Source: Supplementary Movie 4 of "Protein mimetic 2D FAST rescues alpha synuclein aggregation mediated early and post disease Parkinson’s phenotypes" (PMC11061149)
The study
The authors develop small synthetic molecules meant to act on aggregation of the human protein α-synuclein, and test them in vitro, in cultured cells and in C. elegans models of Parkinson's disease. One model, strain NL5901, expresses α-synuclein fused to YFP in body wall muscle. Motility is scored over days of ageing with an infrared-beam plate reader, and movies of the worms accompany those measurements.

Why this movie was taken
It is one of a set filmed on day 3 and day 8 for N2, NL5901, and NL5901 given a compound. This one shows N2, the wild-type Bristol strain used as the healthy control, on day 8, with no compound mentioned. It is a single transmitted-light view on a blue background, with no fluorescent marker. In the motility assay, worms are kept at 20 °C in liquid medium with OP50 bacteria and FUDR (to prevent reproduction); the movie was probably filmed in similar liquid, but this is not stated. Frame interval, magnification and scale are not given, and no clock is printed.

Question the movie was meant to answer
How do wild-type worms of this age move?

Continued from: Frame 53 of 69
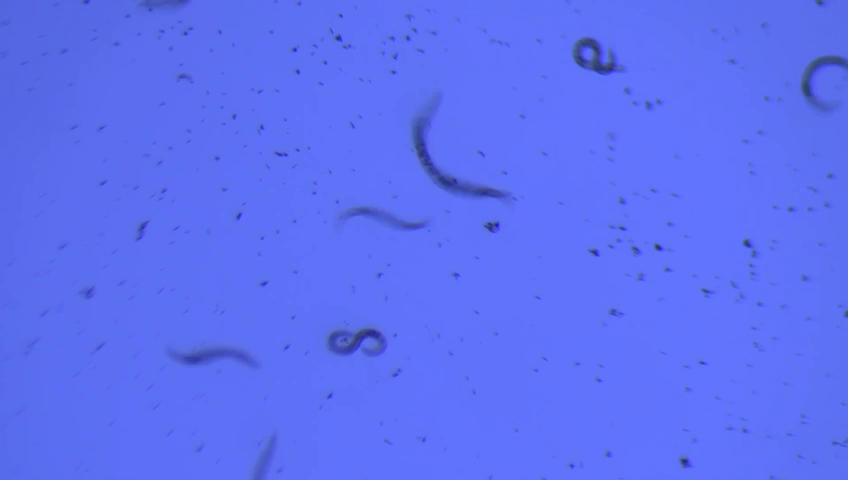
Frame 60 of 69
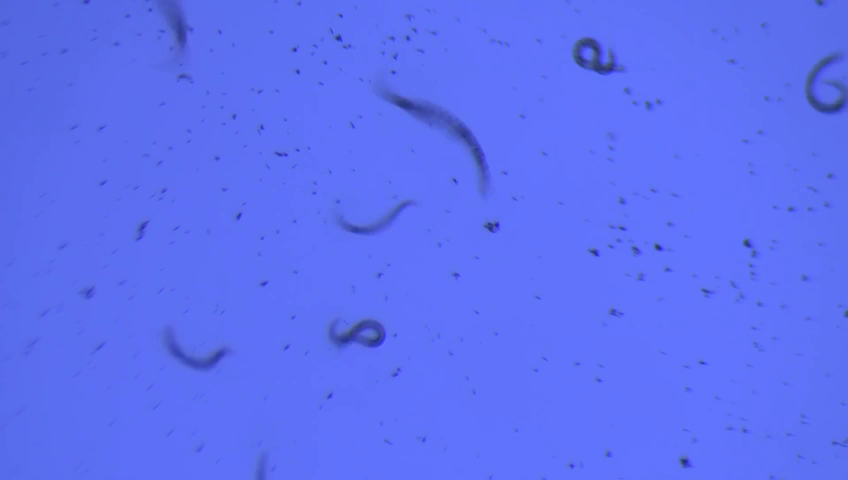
The hooked worm's muscle holds the figure of eight until about frame 58, then releases it from the left: that loop opens with a blurred tip while the right-hand loop closes against the body. Bending has passed left to right ever since about frame 41, making the left end more likely its head, though a prolonged reversal is still possible.

The central worm shows where a slow beat can come from. It keeps one arch from frame 54 to 58, moving forward hardly at all, then flips to the opposite U by frame 60, left end first. Its muscle can still switch quickly, so the delay probably lies in the circuit's timing. The long hold is again on the arch side, as before frame 41. This half-stroke took about six frames, so my seven-frame cycle was not a fixed rhythm.

The large worm keeps its four-frame cycle, and the leftmost worm returns to a U in about five. The right-edge worm closes into a ring, uncoils and curls again, so coiling alone need not mean paralysis, whereas the permanently coiled worm remains still. The worm at the top edge comes further in, sweeping its leading end to alternate sides about every two frames.

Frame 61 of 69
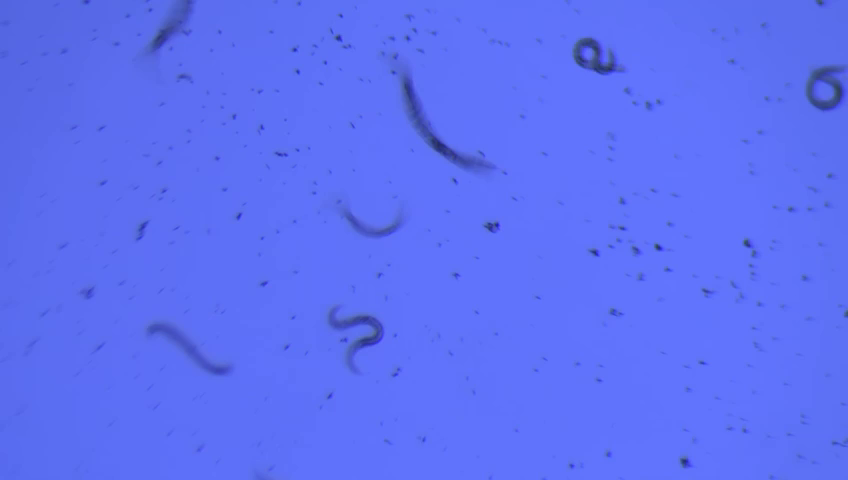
The hooked worm's muscle releases its right-hand loop within one frame: the right end swings clear and its tip curls against the neighbouring arch, while the left end stays hooked. A new opposite bend at the right tip is not expected from a left-to-right wave alone, so it weakens my view that the left end is the head. The sequence would also fit a long reversal, a deep turn and then renewed forward bending from a right-hand head. Passive swing of the freed end is another possibility.

The large worm flips to the opposite arch, the final step of a reversal already begun at its upper end in frame 60; its lower tip still lags. The central worm's U was also incomplete then, and contraction now reaches its right end.

The leftmost worm becomes S-shaped with the new bend at its upper, left-hand end. This is the end that led its recent strokes from below; the animal has turned since about frame 47, carrying that end upward, so the lead has not changed. The right-edge worm closes its ring again, the top-edge worm keeps sweeping, and the coiled worm remains still.

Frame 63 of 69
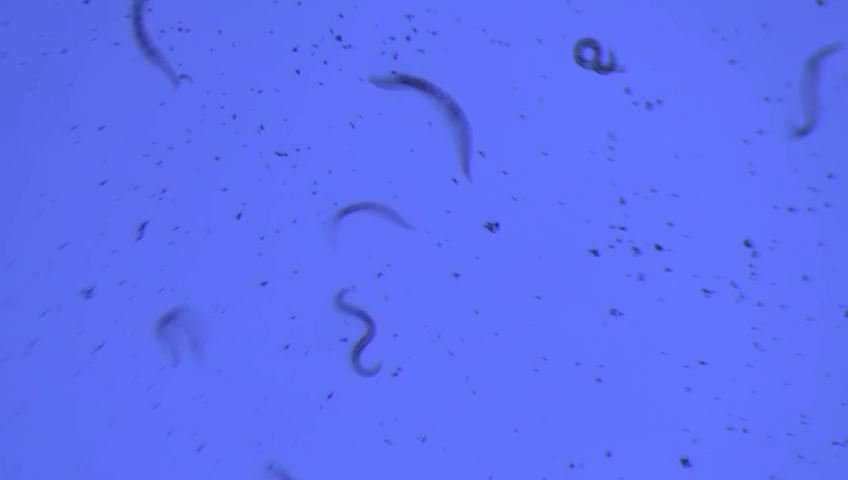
The hooked worm's muscle now builds a real bend at the end it freed. The curl at the lower tip deepens over two frames while the middle arch flattens and shifts toward the opposite end, leaving a clear S. Continued growth argues against a passive swing and favours a wave from this end, so it is again the likelier head and the left-to-right phase was probably a long reversal ending in a turn.

The central worm flips from U to arch in two frames, left end first, with no dwell. Its slow beats therefore reflect variable pauses before switching rather than slow muscle. The large worm keeps its two-frame half-stroke, upper end first.

The leftmost worm's bend, begun at its leading upper end, spreads along the body into a hairpin whose limbs are blurred by a fast sweep, so the same end has led a whole stroke. The right-edge worm springs from ring to open S in two frames, showing its coil was reversible. The coiled worm remains still.

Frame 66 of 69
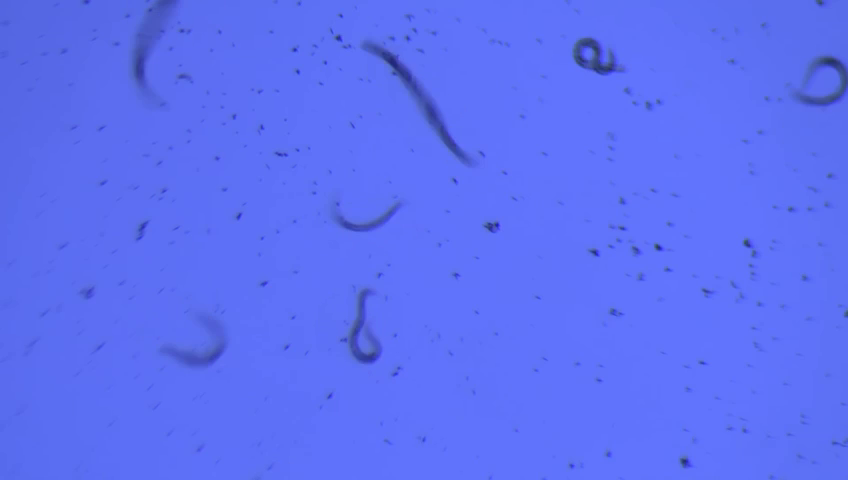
The hooked worm's body wall muscle again concentrates shortening near its lower end. The curl there deepens over three frames until the end folds up beside the body, while the middle bends flatten and the opposite end keeps a small hook. This repeats the folds seen early in the movie, supporting the lower end as its head and recurring turns as its habit, though uneven coordination with age remains possible.

The central worm holds its arch through frame 64, then reaches a U by frame 66, left end first: again a pause followed by a rapid switch. The large worm reaches the opposite bend at frame 65, only about half as deep as its bends near frame 50, and by frame 66 is almost straight, with slight opposite curves at its ends, probably mid-handover rather than pausing. It still advances as fast as before, so the flattening may be another partial roll rather than weaker muscle.

The leftmost worm's new bend starts at its lower left tip and spreads upward into a C. This is most simply the same leading end, now swung downward, although the blurred hairpin makes its ends hard to track. The right-edge worm re-forms a ring; the coiled worm remains still.

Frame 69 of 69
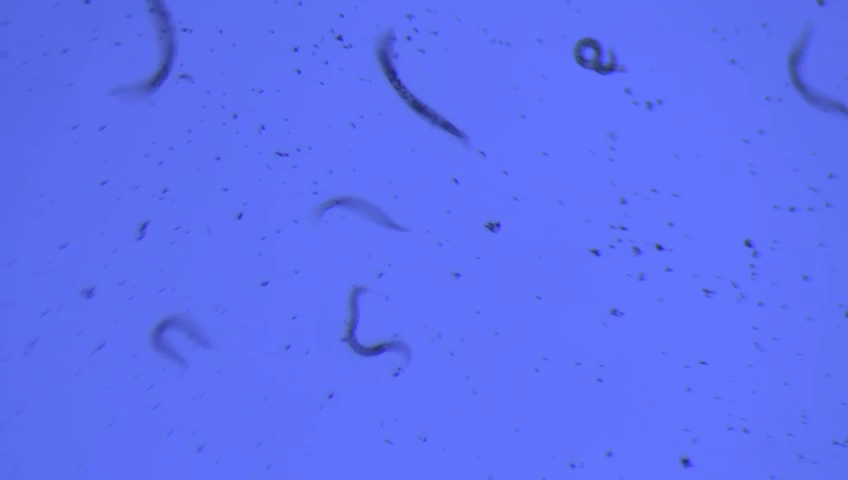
The body wall muscle of the active worms is still alternating sides as the movie ends. The large worm's near-straight shape at frame 66 was indeed a handover: it arches at frame 67 and reaches the opposite bend by frame 69, upper end first. Its two-frame half-stroke is intact, but both bends are shallow, a third to a half as deep as those around frames 47–57. Because it has not slowed along its path, a partial roll is likelier than failing muscle. The central worm completes its U, then passes through an S to an arch, left end first, its mid-body smeared by the sweep. The leftmost worm goes from C through S to a hairpin, led again by the same, left-hand end.

The hooked worm's fold swings open over about two frames, then its tip curls the opposite way while the other end keeps its small hook. This further supports the lower end as head and recurring turns over fixed contracture. The right-edge worm uncoils again, and the top-edge worm keeps bending strongly to alternate sides.

At day 8, then, most of these wild-type worms keep strong, coordinated bending, with timing that varies between animals. The coiled worm never changed posture, but without a touch test, rest, paralysis and death remain indistinguishable.

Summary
Wild-type *C. elegans* swim by contracting body wall muscle on alternate sides, with motor neurons passing each bend along the body. From frame 4 to frame 69, most of these day 8 worms did this repeatedly. New bends usually began at one consistent end, and older bends persisted briefly at the other. The large worm, the central worm and the leftmost worm's neighbour also travelled in the direction of their leading ends, supporting those ends as heads; the neighbour swam out of view late in the movie.

The large worm reversed its bend about every two frames from frame 14 to frame 31. It looked straight at frames 5–9 and 37–40 but kept moving forward, so it probably rolled its bends out of view. From frame 41 it kept the same beat to the end, with shallower visible bends after about frame 59. The central worm switched in two or three frames but sometimes held an arch almost in place (frames 37–40 and 54–58), so its cycle varied from about six to ten frames. The hooked worm made repeated folds, a figure of eight (about frames 53–58) and S shapes, with little net travel. The leftmost worm alternated throughout, tilting at times (near frames 26, 32 and 51). A worm at the right edge coiled and uncoiled, and another beat strongly at the top edge from frame 51. The coiled worm never changed posture.

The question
Most of these day 8 wild-type worms move vigorously, with deep, coordinated, alternating bends that pass along the body. Frames 14–23 and 41–57 show this best in the large worm, and frames 58–63 show rapid switching in the central worm. Movement varies: one worm holds its bend for several frames (37–40, 54–58), one mainly folds and turns (frames 23–30, 53–69), and one stays coiled throughout. In other work wild-type worms beat more slowly, bend less symmetrically and curl more often as they age (PMC4102393), so some of this variety may be normal ageing.

The movie answers the question partly. It describes the kind of movement clearly, but without a frame interval or scale it gives no beat rate or speed. A few worms in one view cannot represent the population, and this movie alone cannot show age-related decline or a difference from NL5901.

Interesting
The large worm looked straight at frames 37–40, yet advanced about 3.5% of its length per frame, as fast as when visibly beating, while its apparent length changed by about a tenth between frames. It probably rolled and kept swimming. I am fairly sure it did not simply rest, less sure that it rolled. If so, counting bends from above would miss strokes. Filming from two directions, or in a chamber too thin for rolling, would test this.

The central worm's slow beats came from held bends, not slow switching, and the longest holds were always on the same side (frames 37–40, 54–58). Brief holds in a bent posture occur in other swimming wild-type worms (PMC7478975). Ageing might lengthen circuit timing, or bias one side, before it weakens muscle, though individual variation is equally possible. My confidence is moderate. Measuring hold and switching times separately on days 3 and 8, with calcium imaging of dorsal and ventral motor neurons, would help.

The hooked worm folded repeatedly and bent in the opposite sequence around frames 41–60, then again from its lower or right end. This could be reversal and turning, or poor coordination; its head identity is only probable. Swimming worms are known to reverse briefly, the wave starting at the tail (PMC4102393). Higher magnification to identify the pharynx, with imaging of reversal command neurons, could separate these.

